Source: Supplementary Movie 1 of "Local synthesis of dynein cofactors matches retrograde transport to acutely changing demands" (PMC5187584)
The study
The authors grow embryonic rat dorsal root ganglion (DRG) neurons in three-compartment microfluidic chambers that separate distal axons from cell bodies. They change nerve growth factor (NGF) or block protein synthesis in the axons only, and film how cargo moves.

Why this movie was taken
It is the baseline condition against which other NGF levels are compared. After 3 days in culture, axons were kept in 5 ng/ml NGF for 24 h, pretreated with DMSO (vehicle, no inhibitor) for 2 h, then given 5 ng/ml NGF and LysoTracker Green for 15 min before imaging. LysoTracker marks acidic vesicles, in axons mainly late endosomes and autophagosomes. Single panel, widefield live imaging of a field of axons; one image every 13 s for about 4 min (19 frames). The colours look like an intensity scale (dark blue dim, green to white bright), but the paper does not explain them. There is no scale bar or clock, and the direction towards the cell bodies is not marked.

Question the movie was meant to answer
How do LysoTracker-labelled particles behave in axons at the baseline NGF level: which move, which stay, and in what directions?

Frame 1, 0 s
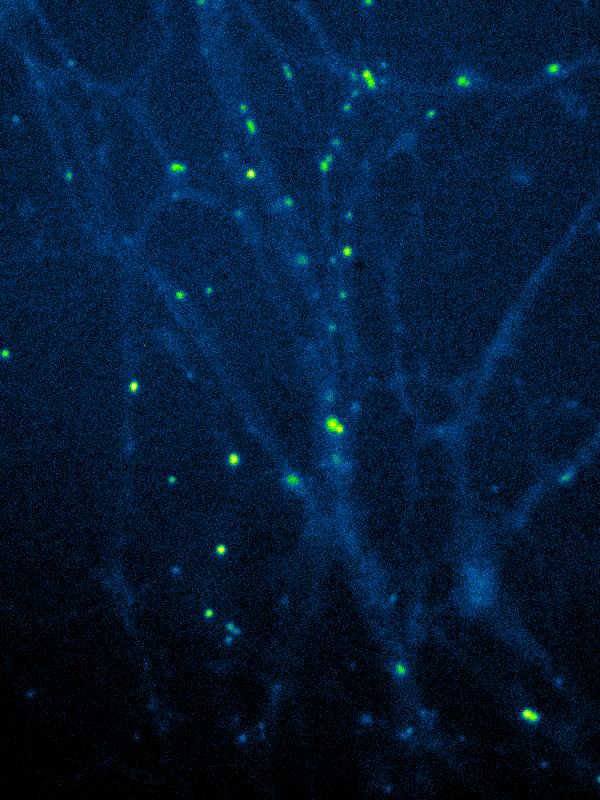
These sensory axons run as a branching, partly bundled network, and their acidic organelles are the cargo being followed. Proton pumps acidify late endosomes and autophagosomes, which trap LysoTracker. In axons generally, many such organelles form or mature distally, then dynein carries them along microtubules toward the cell body for degradation and, for endosomes with active NGF receptors, for signalling; kinesins pull outward, so cargo can also pause or reverse. The axons have received steady 5 ng/ml NGF with vehicle only, so local protein synthesis is intact. This movie therefore sets the baseline for asking whether changed NGF or newly made axonal proteins alter transport.

The axons already hold several dozen separate acidic compartments, some strung along one tract like beads, others isolated. Their brightness varies widely, probably reflecting differences in size, acidity and focus, and the paired or elongated spots may be neighbouring organelles too close to resolve. Faint signal outlines largely continuous axons, with no obvious widespread fragmentation. Some bright particles lie off any visible axon, perhaps in neurites too thin to see or in debris. One frame cannot separate moving from parked organelles, and without the cell-body direction, later movement cannot be called retrograde or anterograde.

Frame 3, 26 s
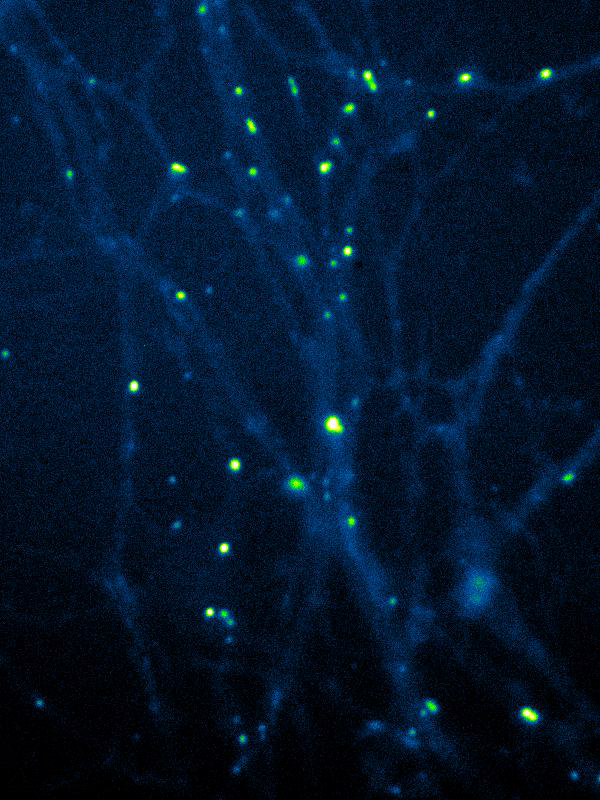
The axons are now moving some acidic organelles along their microtubules while most stay parked. Two moderately bright organelles in the central bundle travel the same way, toward the lower end of the field: one approaches the junction slowly over the first 13 s and then faster, and the other, well ahead of it, speeds up in the same way. Higher in the bundle, others creep the opposite way and at least one descends, so traffic is bidirectional. The bundle probably holds several axons, so this need not mean reversal within one axon, and dynein and kinesin cannot yet be assigned.

Many of the brightest organelles barely shift, perhaps docked, short of active motors, or held in a motor tug-of-war. Near the upper branch, two close organelles draw together into one spot, which could be fusion or simple overlap. One faint off-axon particle seems to jump and then stop, favouring an unseen thin neurite, though frame-to-frame identity is uncertain. Many spots brighten while the cell-free background falls, probably from improved focus rather than acidification.

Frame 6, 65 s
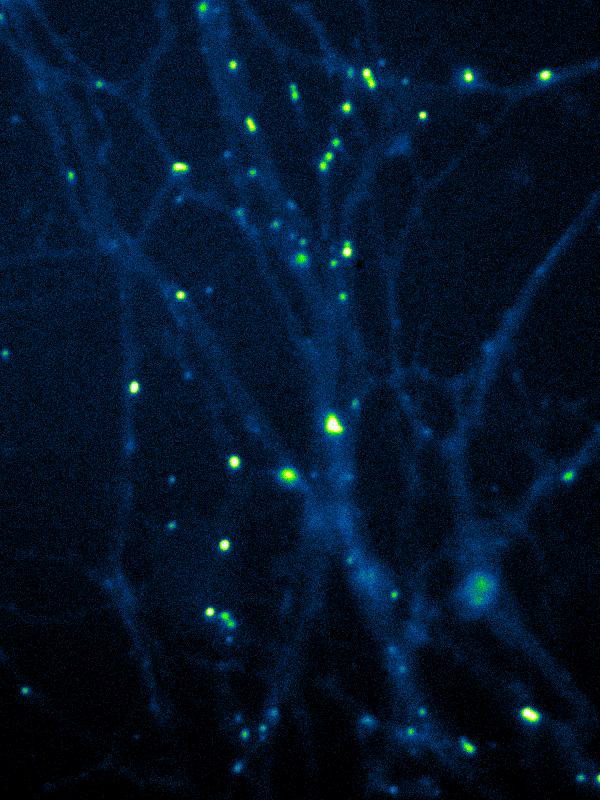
The axons keep moving a few acidic organelles in starts and stops, along paths that parked organelles share. The lead organelle in the lower bundle separates from a faint neighbour that stays put, then slows with each frame, as if its motors were disengaging or meeting resistance. The one behind creeps past the junction, then blurs and dims, so it probably continues downward out of focus. A small organelle now sits just below the junction and shifts up and down by a few of its own widths at most. Another in the upper bundle climbs and nearly stops by 65 s, and the large one beside the junction edges away along its side axon, so traffic remains bidirectional.

Contact need not mean fusion, but fusion is not excluded. The pair that merged near the upper branch stays one compact spot through 65 s, as expected for fusion, tight tethering or lasting overlap. In the row of organelles just below it, two neighbours blur together at 52 s and stand apart again by 65 s, so overlap or brief contact explains that meeting. Lower still, a small organelle descends to a bright parked one and stays beside it, perhaps tethered or simply halted on a neighbouring track. Most of the brightest organelles still hold position, so slow or paused cargo dominates this baseline.

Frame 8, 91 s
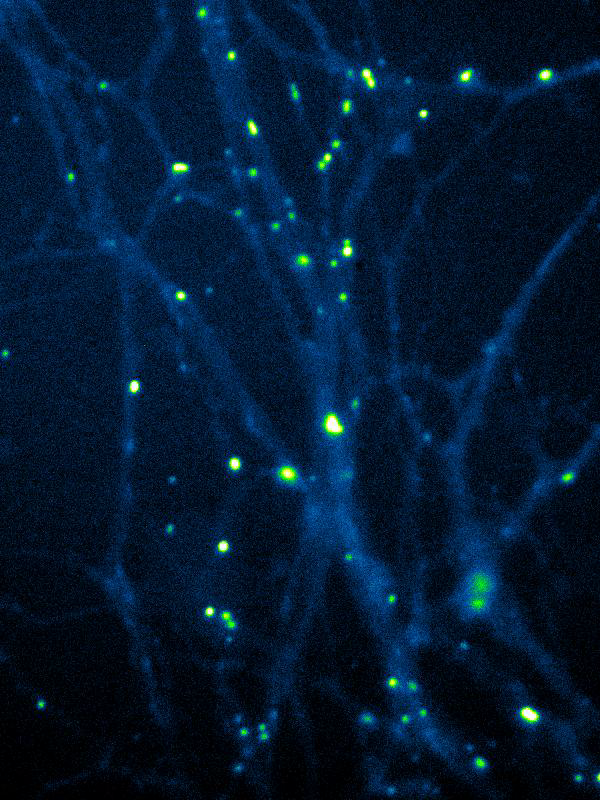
The axons are regulating each organelle separately, so neighbouring cargo in the lower bundle moves in turns. Of two dim organelles there, one descends first and then almost stops; the other barely shifts at first, then makes a longer downward run and draws level. If these identities hold, motor engagement or a local obstacle probably sets each pause, rather than a change along the whole bundle. Both brighten, most likely on entering focus, and one may be the trailing organelle lost earlier.

A third organelle below them climbs slowly, then faster, while another farther down the bundle keeps descending. In the upper bundle, two organelles pass the same large parked one in opposite directions: a small one climbs away above it, while another edges out from under it at 78 s and is running down toward the junction by 91 s. Stationary cargo therefore does not block every track. An isolated particle at the lower margin jumps, then nearly stops, again consistent with a neurite too thin to see. The brightest organelles still hardly move. In the swelling beside the bundle, two acidic patches, already faintly separable, stand out more clearly, probably clustered organelles coming into focus.

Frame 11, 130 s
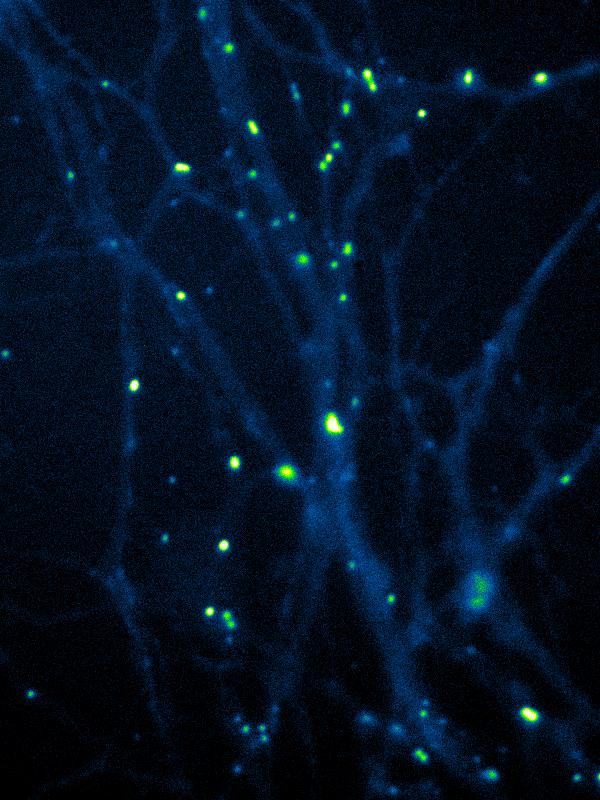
The axons continue to move a few organelles at independent speeds, with two clear downward runs. In the central bundle, the organelle that emerged from beneath the large parked one descends in nearly equal steps until 117 s, then slows sharply just above the brightest parked organelle. In the lower bundle, a bright organelle descends for about 26 s and then nearly stops. In both, the motors probably lose grip or meet resistance. On its way the lower one meets a dimmer organelle. By 130 s an elongated, double spot lies farther down and only a blurred body remains beside the meeting place, so the two may have travelled together, briefly tethered. The dimmer one could instead have slipped past unseen, perhaps joining the small organelles around the parked one just above.

Transport also reaches the finer neurites. Left of the bundle, a faint organelle climbs steadily, whereas the isolated particle at the lower margin pauses and then jumps again, as expected for cargo on an unseen track.

Most of the brightest organelles remain parked. Everything dims by 130 s, including the cell-free background, so a change in illumination or display explains this better than loss of acidity.

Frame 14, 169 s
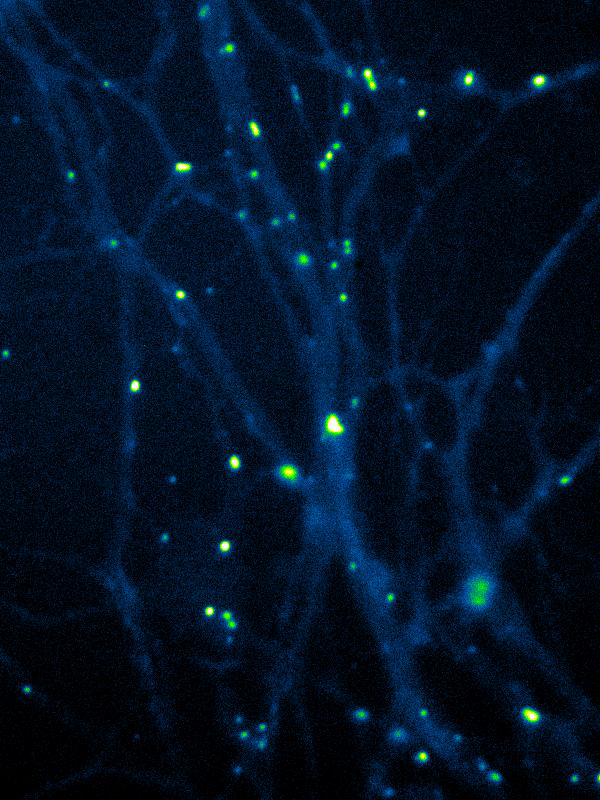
The axons mostly hold their acidic organelles in place during this interval, but a few small ones slip past parked cargo. In the central bundle, the organelle that slowed above the brightest parked one touches its upper edge at 143 s, is lost in it at 156 s, and a bulge shows on the lower edge at 169 s. It has probably passed along a neighbouring track, so parked cargo slows traffic here at most.

Just below the junction, a small organelle climbs briefly, then slides back to about its starting point, as it has done on a similar small scale since it appeared, while its neighbour stays put. Local drift is therefore unlikely. Opposed motors trading control or a loose tether would fit, whereas earlier bidirectional traffic could have come from separate axons.

Farther down, the double spot becomes compact within 13 s, so any tethering was brief, or the two now overlap. Nearby, two dim organelles appear to leave a parked one and run downward in file, the second reaching places the first occupied earlier, though they are too alike for certain identity. In the cluster left of the bundle, two organelles creep downward while a third holds still.

The patches in the swelling brighten again at 143 s although the background does not, so focus probably contributes here.

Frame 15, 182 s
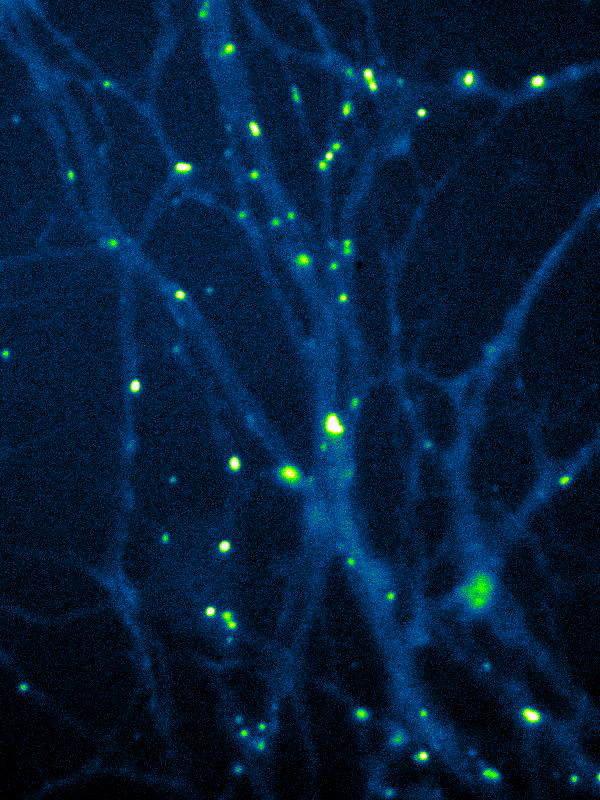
The axons now show a short burst of transport in the lower branches, where at least two faint organelles run the same way, away from the junction. One moves down the fine branch below the swelling toward a bright parked organelle. Another in the lower bundle probably covers a similar distance, though it is dim enough that its identity is less certain. Farther down, a third organelle closes on a brighter neighbour until the two look like one elongated spot, which again need not mean fusion.

The organelle that reversed just below the junction edges upward again while its neighbour barely shifts. Such small back-and-forth steps fit a loose tether or balanced motors better than a committed run.

A small organelle now stands clear beneath the brightest parked one. Since one reached that parked organelle from above at 143 s and bulged from its lower edge at 169 s, this is most likely the same cargo after passing it, although release of a different organelle is possible. The swelling now shows about three patches, supporting clustered organelles. Everything brightens at once, cell-free background included, so illumination or display has changed rather than organelle acidity.

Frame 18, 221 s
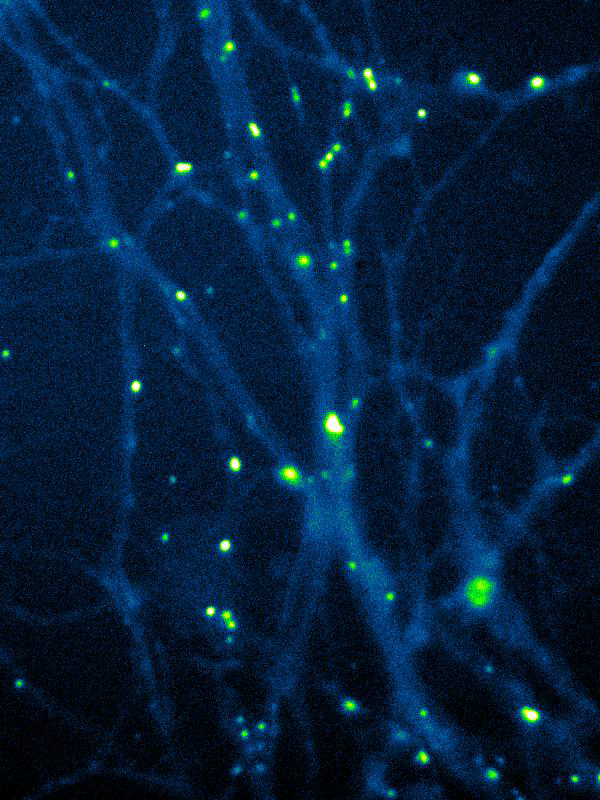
The axons keep moving organelles in short, separately timed runs that mostly end in a pause. The small organelle that emerged beneath the brightest parked one keeps going: it descends toward the junction, slows, then slips back slightly while its neighbours hold still. Continued travel strengthens the case for passing cargo, and opposed motors or a loose tether could explain the backslip. From 208 s a dim organelle shows just above the same parked one, and by 221 s a similar one is much farther up; if they are the same, this is an unusually fast run, its single step nearly twice the longest step of the organelle that came down this bundle.

Below, an organelle in a thin side neurite and another in the cluster left of the bundle each step after 195 s, in different directions, then stop. The faint organelle under the swelling has stalled short of its bright neighbour.

Farther down, the elongated spot becomes compact with a dim organelle nearby, so the two may have parted without fusing. Most bright organelles remain parked.

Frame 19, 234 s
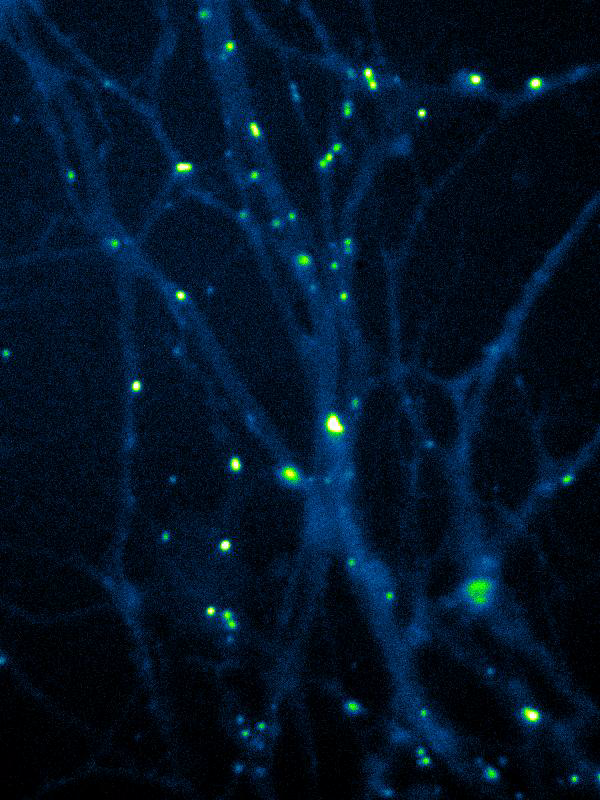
The axons end the recording as they began, with most acidic organelles parked and a few on individual runs. A dim organelle in the central bundle leaves its 221 s position, and a similar one appears farther up, just below a bright parked organelle. This continuation supports the fast climb suggested earlier, now probably slowing, though its identity still rests on position alone. At lower left, a particle runs up a barely visible neurite to the edge of the field, a clear case of apparently isolated cargo riding a thin process.

In the lower bundle, one spot resolves into two touching organelles, so compactness did not prove fusion. The small organelle near the junction edges downward again, fitting balanced motors or a loose tether. The swelling's patches change outline, from rearrangement or focus.

Over 234 s, the baseline is therefore mostly stationary cargo, with a mobile minority making intermittent, bidirectional runs. Retrograde and anterograde shares cannot be assigned without the cell-body direction.

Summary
DRG axons carry acidic organelles, mainly late endosomes and autophagosomes, along microtubules. In axons generally, dynein pulls inward and kinesins outward, so each organelle can run, pause or reverse. At steady 5 ng/ml NGF with vehicle, most LysoTracker-labelled organelles stay parked or creep from 0 to 234 s, including most of the brightest. A mobile minority makes short runs that usually end in a pause. The longest followed run is in the central bundle: from 78 to 208 s a small organelle descends from one large parked organelle, slows, passes the brightest parked one and nears the junction. Another climbs the upper bundle by 130 s and then nearly stops; another descends the lower bundle between 65 and 130 s and then parks. A small organelle below the junction steps back and forth from 39 s onward, which fits opposed motors or a loose tether, while at lower left one leaves along a thin neurite by 234 s. Neighbours move at different times, so control is probably local to each organelle. Meetings and separations do not establish fusion. Brightness swings that include the cell-free background, as at 130, 182 and 234 s, reflect illumination or display rather than acidity; focus probably adds to the early brightening.

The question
The movie answers this partly. Parked organelles dominate: compare the brightest one above the central junction, those on the left axons and near the lower right edge at 0, 65, 130, 182 and 234 s. Movers are fewer and intermittent, and they travel both up and down the field, as in the central bundle, where one descends from 78 to 208 s and another probably climbs fast from 208 to 234 s. Retrograde and anterograde shares cannot be given without the cell-body direction, and bundled axons may not share one polarity. Sampling every 13 s can miss fast runs or confuse identities. One baseline movie also cannot show an effect of NGF or axonal protein synthesis.

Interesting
1. A bright organelle on the upper right axon creeps toward a branch point from 0 to 234 s, and the bright one on the other side of that branch shifts a shorter distance toward it. The axon at the branch point also moves, downward in the field, so local axon movement probably contributes; resisted motor transport could add the rest. Co-imaging an axonal membrane marker and mitochondria, with acute dynein inhibition, would separate them.

2. The lower-left organelle twice jumps away from the field edge (0 to 13 s and 65 to 78 s), drifts back more slowly each time, then leaves along its neurite between 221 and 234 s. Release from a tether or a change in motor balance could explain this. I am moderately sure it is one organelle. Faster imaging with labelled dynein or kinesin adaptors would test it.

3. The swelling at lower right holds clustered acidic patches throughout. It could be an axonal varicosity storing degradative organelles, or a Schwann cell on the axons. Its identity is unknown. Axonal and Schwann-cell markers, LAMP1 and LC3 labelling, and focal stacks would distinguish these.

